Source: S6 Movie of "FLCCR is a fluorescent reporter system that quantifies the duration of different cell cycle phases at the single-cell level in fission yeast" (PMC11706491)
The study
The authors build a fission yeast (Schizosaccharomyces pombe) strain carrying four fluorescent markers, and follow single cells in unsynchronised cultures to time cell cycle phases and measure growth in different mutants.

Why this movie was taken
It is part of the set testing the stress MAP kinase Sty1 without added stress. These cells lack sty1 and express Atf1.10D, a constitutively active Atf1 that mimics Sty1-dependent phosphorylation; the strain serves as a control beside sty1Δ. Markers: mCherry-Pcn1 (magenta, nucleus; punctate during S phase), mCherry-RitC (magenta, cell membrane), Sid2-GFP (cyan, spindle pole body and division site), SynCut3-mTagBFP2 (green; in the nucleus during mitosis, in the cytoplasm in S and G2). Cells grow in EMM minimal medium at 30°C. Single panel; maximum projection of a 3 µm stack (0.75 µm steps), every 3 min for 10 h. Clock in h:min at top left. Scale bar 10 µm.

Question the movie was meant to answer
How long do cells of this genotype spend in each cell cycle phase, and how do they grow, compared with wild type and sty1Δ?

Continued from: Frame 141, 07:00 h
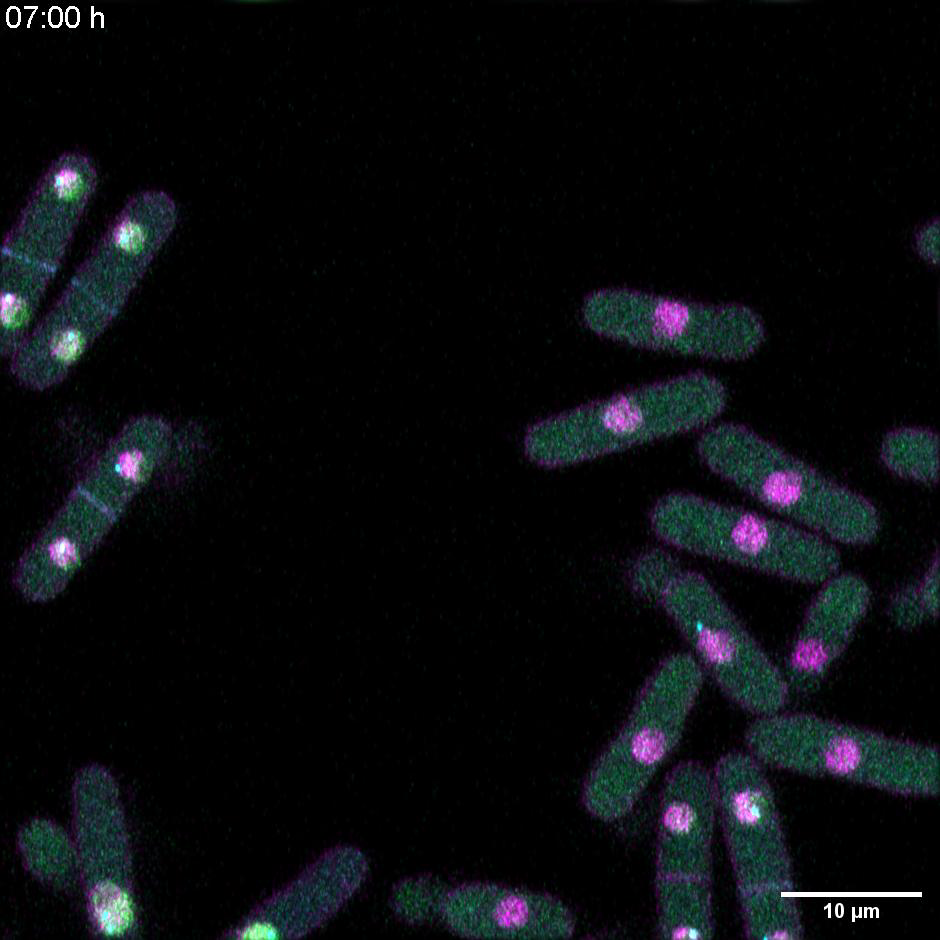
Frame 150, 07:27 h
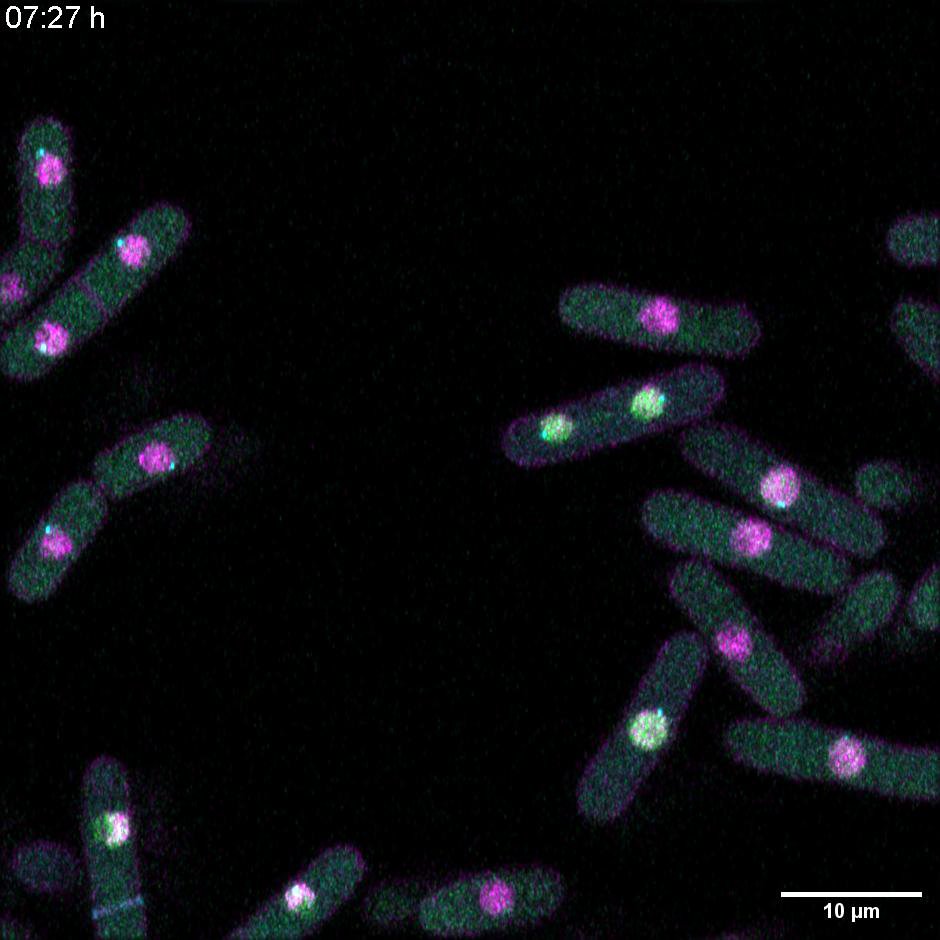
Mitotic commitment now spreads through the crowded G2 cells, again on staggered schedules. The second cell from the top, about 16 µm long, shows clear nuclear SynCut3 at 07:12 and has emptied its cytoplasm by 07:18. Its nucleus is stretched by 07:24 and its daughter nuclei are nearly 7 µm apart by 07:27, fitting rapid spindle elongation.

Two cells below follow, at about 15–16 and 16–17 µm, with Sid2 at the nucleus. The shorter switches sharply, its nucleus filling between about 07:21 and 07:27. In the longer, nuclear SynCut3 creeps up from about 07:06–07:15 and the cytoplasm is only partly drained. These lengths lie within the range of wild-type cells carrying the same markers, so large size is not universal here. Neighbours of 14–16 µm remain in G2.

On the opposite side, the isolated cell's daughters separated by 07:24 and the edge cell's by 07:27. The edge cell's neighbour retains a RitC-lined septum, with clumped Pcn1 suggesting S phase and SynCut3 back in the cytoplasm.

Of the two cells that had just entered mitosis at the bottom edge, one parted its nuclei by about 07:18. Sid2 now spans its division site while SynCut3 leaves the visible nucleus.

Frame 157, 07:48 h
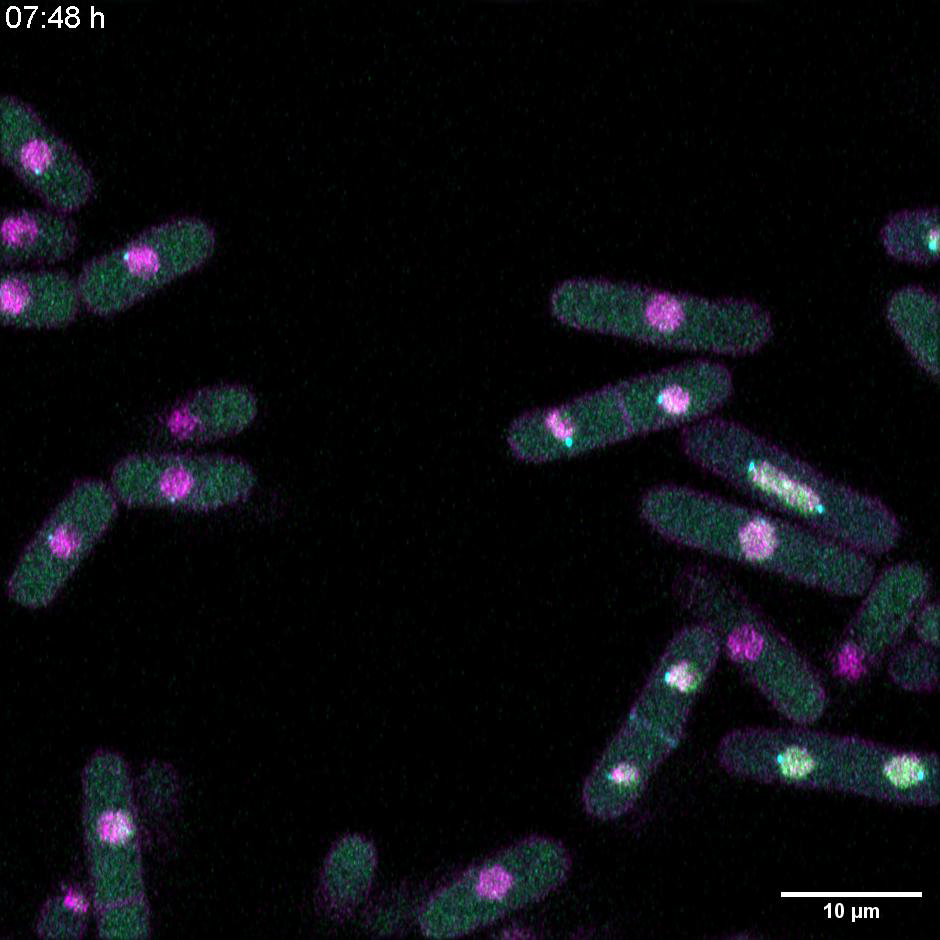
The staggered mitoses progress through anaphase and septation, and they show that the run-up to anaphase varies in length. The second cell from the top received Sid2 medially by 07:30. Its medial Sid2 has since faded, RitC lines a new membrane there, and SynCut3 is back in the cytoplasm about 35 minutes after entry, as CDK activity presumably fell.

Of its two followers, the shorter stretched its nucleus at 07:36 and parted it by 07:42, and now carries Sid2 at its middle. The longer took about half an hour to fill its nucleus with SynCut3, emptying its cytoplasm only by 07:39, and stretches its nucleus now, 9 minutes later. The edge cell below went from first accumulation at about 07:21–07:30 to full import by 07:36 and has already parted its nuclei to nearly 8 µm. Because both cells reach anaphase about 9 minutes after import is complete, the lag lies in the gradual build-up. Slow CDK activation is therefore a likelier cause than slow spindle assembly, though SynCut3 is only an indirect readout.

Between them, a cell now about 17 µm long shows the first nuclear SynCut3, while the top cell, near 16 µm, stays in G2. Opposite, the septated edge neighbour has separated its daughters, whose Pcn1 is smoothing.

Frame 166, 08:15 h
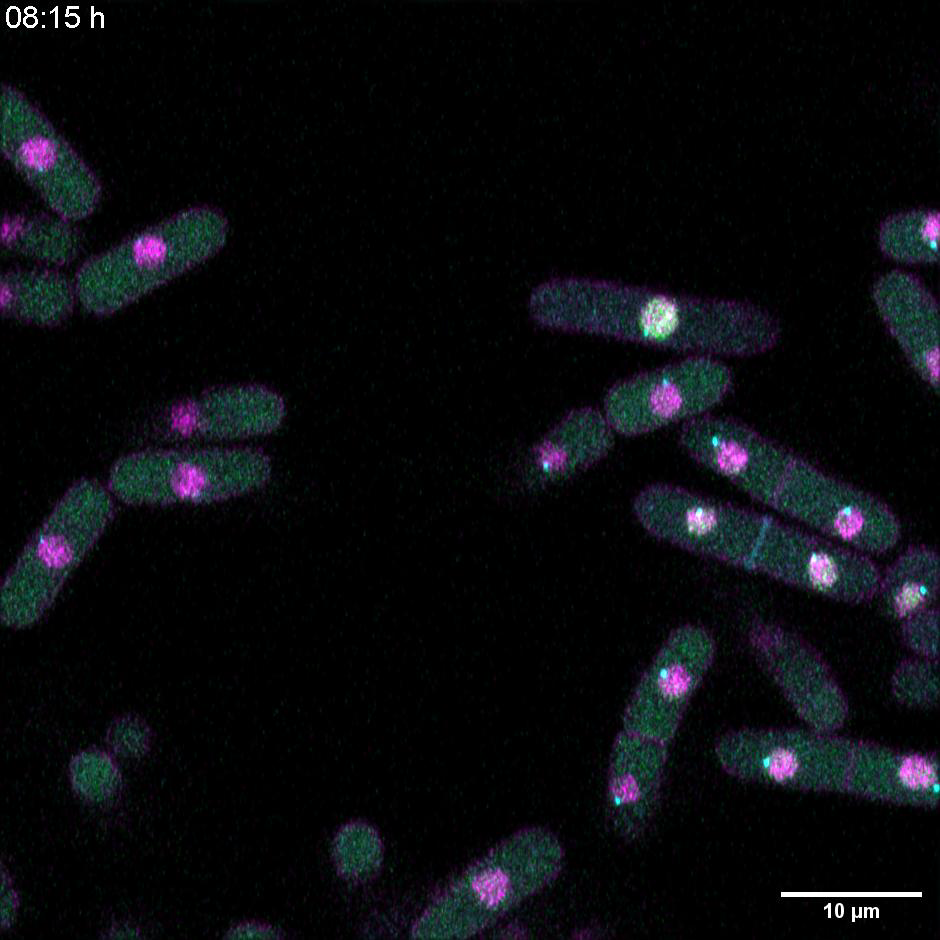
The slow-entering cell now leaves mitosis and septates at the usual pace, so its delay lay in the gradual build-up of nuclear SynCut3 before anaphase. Having stretched its nucleus at 07:48, it parts its daughter nuclei by 07:54, and Sid2 spans the division site by 07:57 and fades by about 08:12 as RitC lines a membrane there. Once anaphase starts, then, the septation network seems to run on a steadier timetable.

The 17 µm cell below supports this: SynCut3 leaves its cytoplasm by 07:54, its nucleus stretches at 08:00, the nuclei part by 08:06 and Sid2 crosses its middle by 08:12. Some nuclear SynCut3 remains, so the return to the cytoplasm is incomplete.

The top cell, after a longer G2, reaches about 18 µm and commits abruptly: nuclear SynCut3, creeping up since about 08:00, jumps at 08:12 and largely empties the cytoplasm by 08:15. The second cell's daughters separate by 08:06, and the shorter follower is bending at its septum, with clumped Pcn1 hinting at S phase. Opposite, daughters lengthen with faded Sid2 spots, fitting G2.

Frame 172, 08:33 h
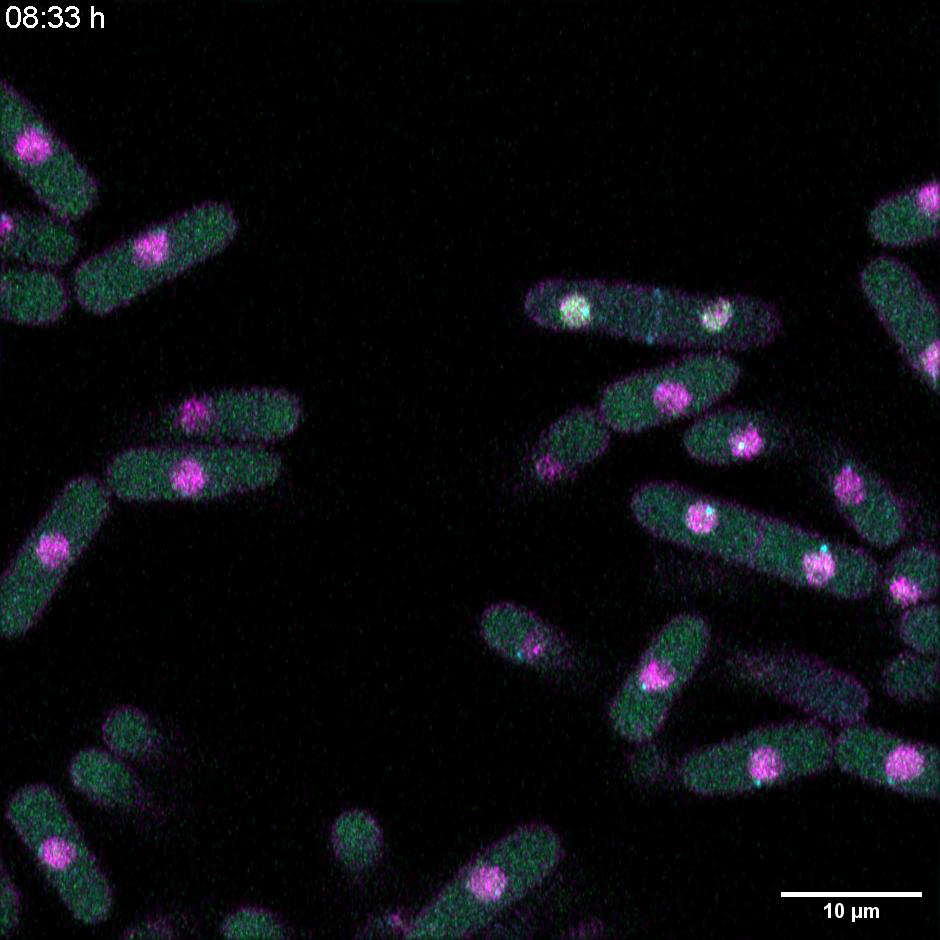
The late-committing top cell now passes through mitosis at a normal pace, so its delay again lay in G2. Its nucleus stretches at 08:24, about 12 minutes after SynCut3 rose, and parts by 08:27. Spindle elongation carries the daughter nuclei from about 7 to 10 µm apart in the next 3 minutes, then nearly stops. Sid2 now appears faintly at opposite edges of the cell middle, while both nuclei retain SynCut3, so the septation network is engaging before CDK exit is complete.

The 17 µm cell supports a steady septation timetable: medial Sid2 fades by about 08:24–08:27, some 15 minutes after arriving, leaving a RitC-lined membrane as SynCut3 returns to the cytoplasm. The slow-entering cell's daughters separate by 08:30, about 36 minutes after its nuclei parted. Two other septated cells separated by 08:21–08:24.

A tilted cell among them has lost cytoplasmic SynCut3 and is probably entering mitosis, though its nucleus is out of view. Opposite, the G2-like cells keep lengthening. The full-length cell newly visible below them tipped into view.

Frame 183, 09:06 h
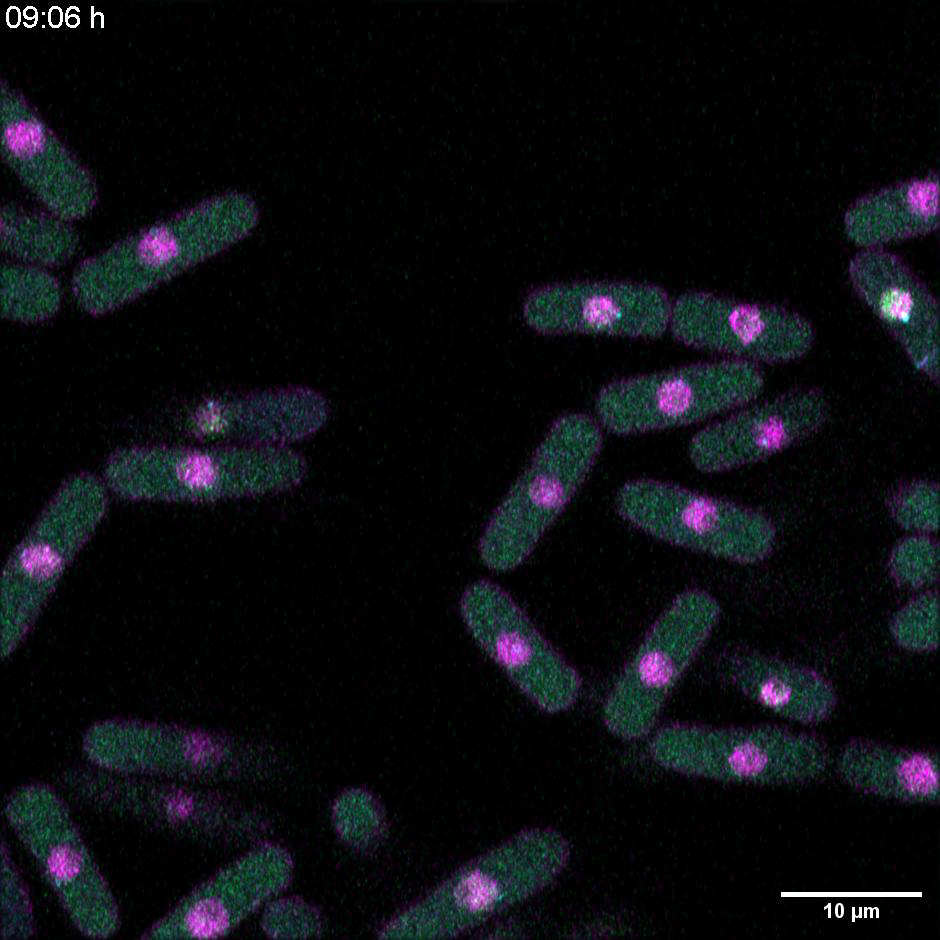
Mitotic exit keeps the steady timetable even in cells that entered late. In the top cell, Sid2 spans the division site at 08:39 and has largely faded by 08:45, leaving a RitC-lined membrane as SynCut3 drains from the nuclei. Its daughters have separated by 09:06, about 39 minutes after the nuclei parted. The 17 µm cell's daughters separate by 08:45, again roughly 39 minutes, close to the slow-entering cell's 36. Clumped Pcn1 in a top daughter hints at S phase.

The tilted cell's suspected mitosis is confirmed: a SynCut3-filled nucleus with Sid2 comes into view by 08:45, and SynCut3 is largely cytoplasmic by 09:06.

At the opposite end of the sequence, the upper edge cell empties its cytoplasm of SynCut3 by 08:45 and stretches its nucleus by 08:51. One daughter nucleus has moved toward the visible tip by 08:57, and the cell now carries medial Sid2. Across the field, a partly hidden cell commits between 09:00 and 09:06, while its neighbour, now about 14–15 µm, stays in G2. Several daughters' abrupt lengthening is tipping into view, not growth.

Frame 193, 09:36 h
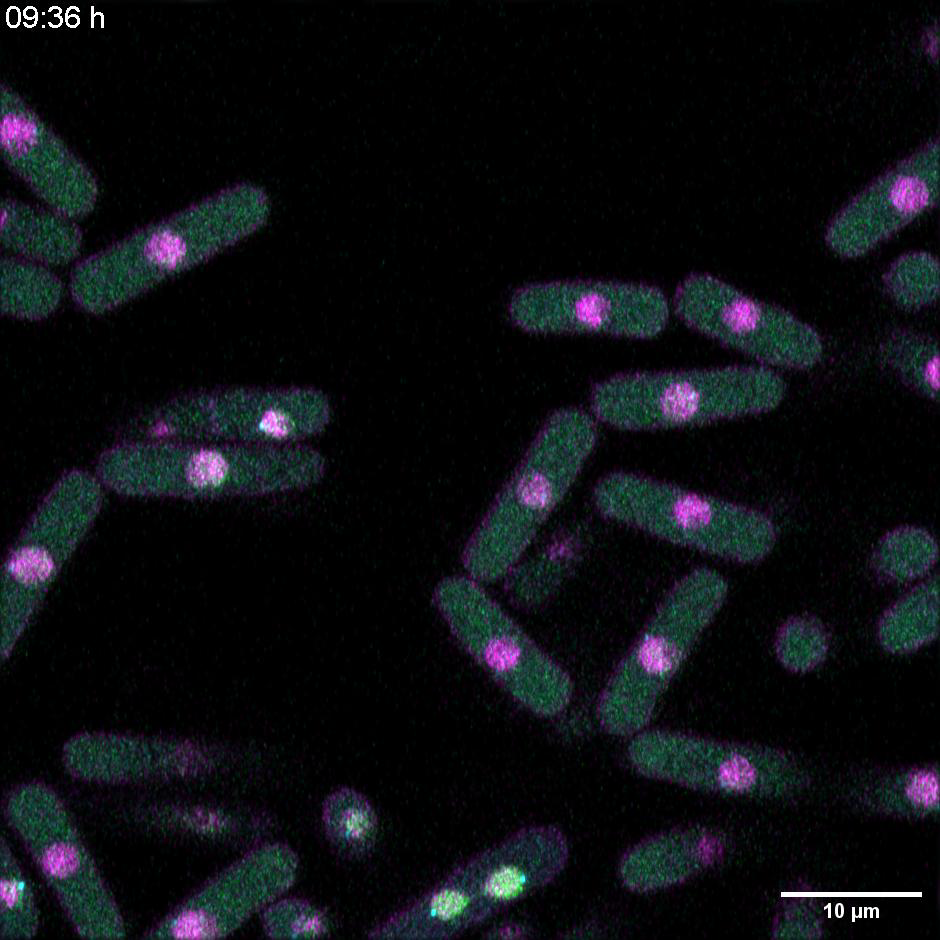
Division continues on the familiar timetable while new cells commit. The partly hidden cell stretches its nucleus at 09:12 and parts it by 09:15. Its medial Sid2, seen from about 09:21, is mostly gone by 09:36, when its remaining pole-body spot faces inward. SynCut3 is back in the cytoplasm 30–36 minutes after entry, as CDK activity presumably fell.

The long cell at the bottom edge shows two-step entry: nuclear SynCut3 creeps up over the first quarter hour, then jumps between 09:18 and 09:27 as the cytoplasm empties. At 09:36 two nuclei lie about 4 µm apart with Sid2 on their outward-facing poles, fitting early spindle elongation. The end-on cell beside it drained its cytoplasm gradually, by about 09:21, and its SynCut3-filled nucleus has just come into view.

The upper edge cell's daughters have probably separated. In the top pair of the crowded group, Pcn1 has smoothed and Sid2 spots have faded as both lengthen to about 11 µm, fitting G2. The hidden cell's neighbour, near 16 µm, has a slowly rising nuclear signal since about 09:18 but still keeps most SynCut3 cytoplasmic, so the run-up to mitosis remains variable.

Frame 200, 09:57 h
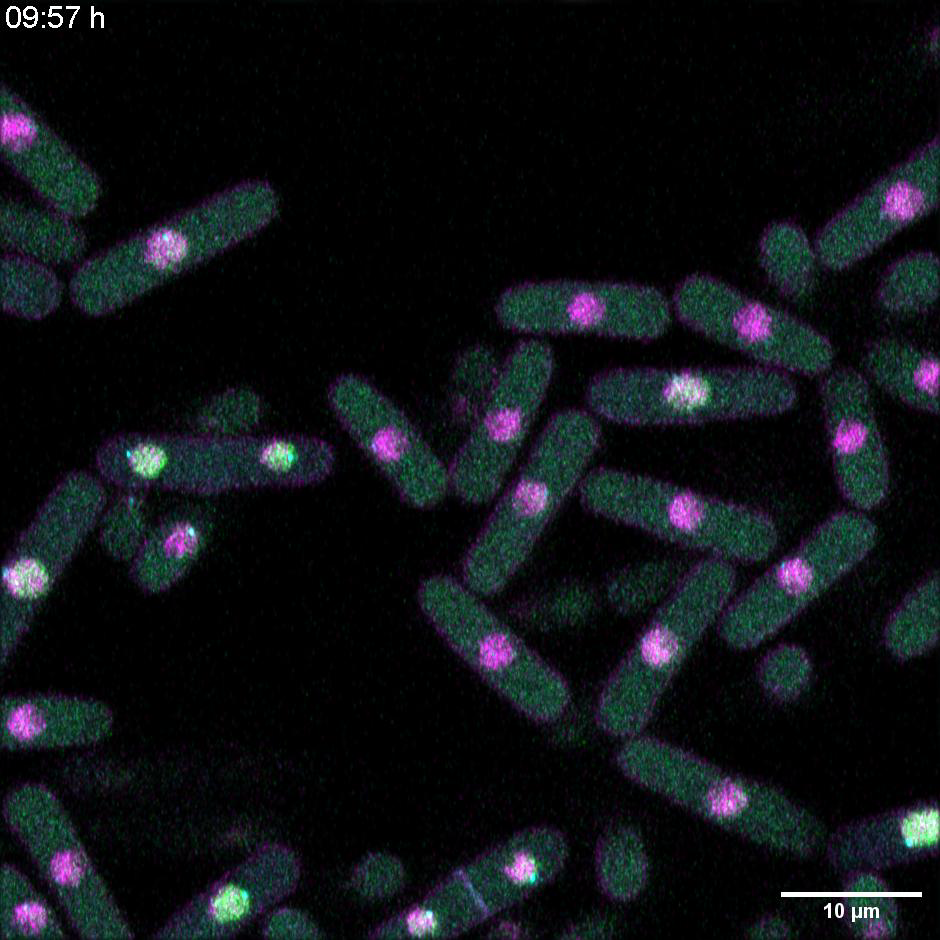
Two commitments that were only pending at 09:36 have now run quickly to anaphase. In the hidden cell's neighbour, now about 17 µm, SynCut3 emptied from the cytoplasm by 09:42–09:48. The nucleus stretched at 09:51, and its halves moved from about 5 to 9 µm apart between 09:54 and 09:57, fitting spindle-driven anaphase B. Near the bottom edge, a second cell filled its nucleus by 09:48 and stretched it by 09:54; its sister nucleus is probably beyond the field.

The long bottom-edge cell's nuclei reached about 10 µm apart by 09:42. Its septum-site membrane is visible by 09:48, and SynCut3 is returning to the cytoplasm, so exit keeps its usual pace. The hidden cell's visible daughter swung away by 09:54, about 39 minutes after nuclear parting, probably marking separation.

New commitments continue. The right-edge cell, after a slow nuclear rise since about 09:20, has fully emptied its cytoplasm by 09:54, while nuclear SynCut3 is still building in the third crowded cell, near 15 µm, and in the left-edge cell. Thus G2 length and commitment size stay variable, while late mitosis stays steady. Several full-length cells appearing abruptly moved into view; they are not newborns.

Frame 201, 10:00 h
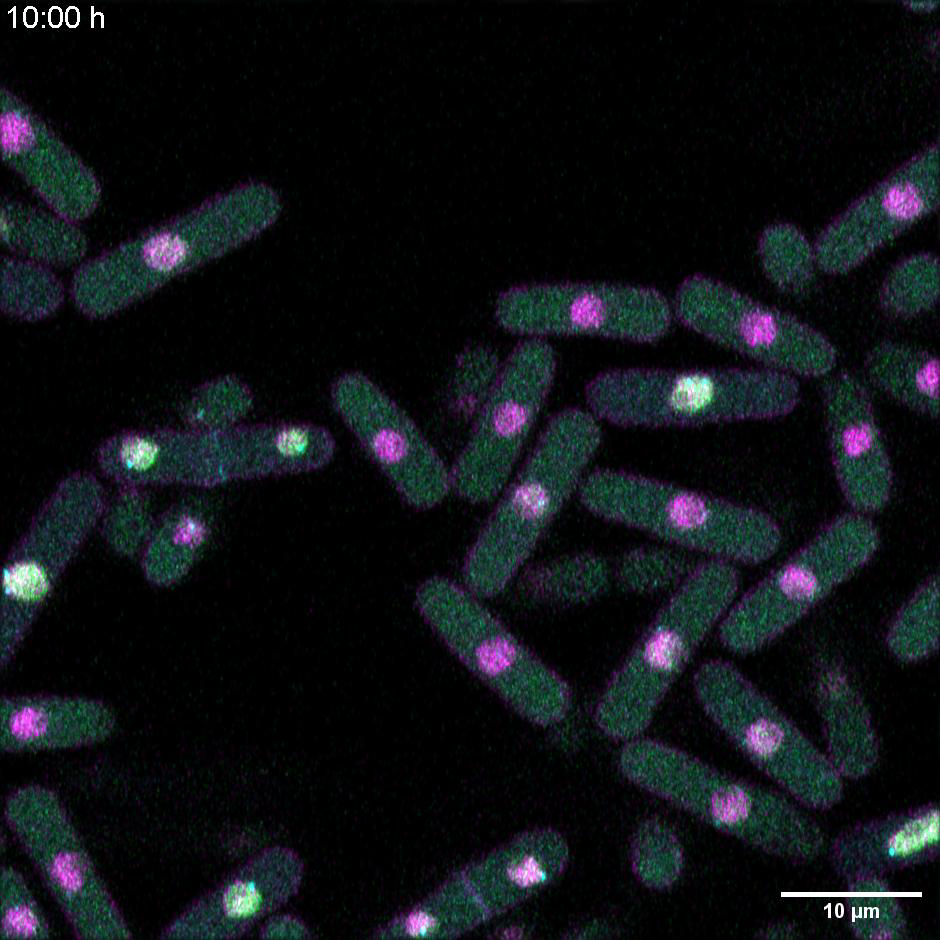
Spindle elongation hands over to septation in the large anaphase cell. Its daughter nuclei moved from about 9 to nearly 11 µm apart in 3 minutes, and Sid2 now faintly spans the division site while both nuclei still hold SynCut3. Recruitment of the septation network thus again precedes full SynCut3 return, about 9 minutes after the nucleus stretched. At the right edge, another nucleus has just elongated, with Sid2 at its visible end, as expected at anaphase onset.

The third crowded cell, about 15 µm long, and the left-edge cell now have brighter nuclear SynCut3 and emptier cytoplasm, confirming commitment and fitting rapid CDK activation. A nearby cell about 14 µm long tipped from end-on into view; its modest nuclear SynCut3 may be an early rise.

Over ten hours, active Atf1 without Sty1 supports repeated growth and division, with variable G2 and commitment size but steadier mitotic exit. Whether it restores wild-type timing needs the comparison strains.

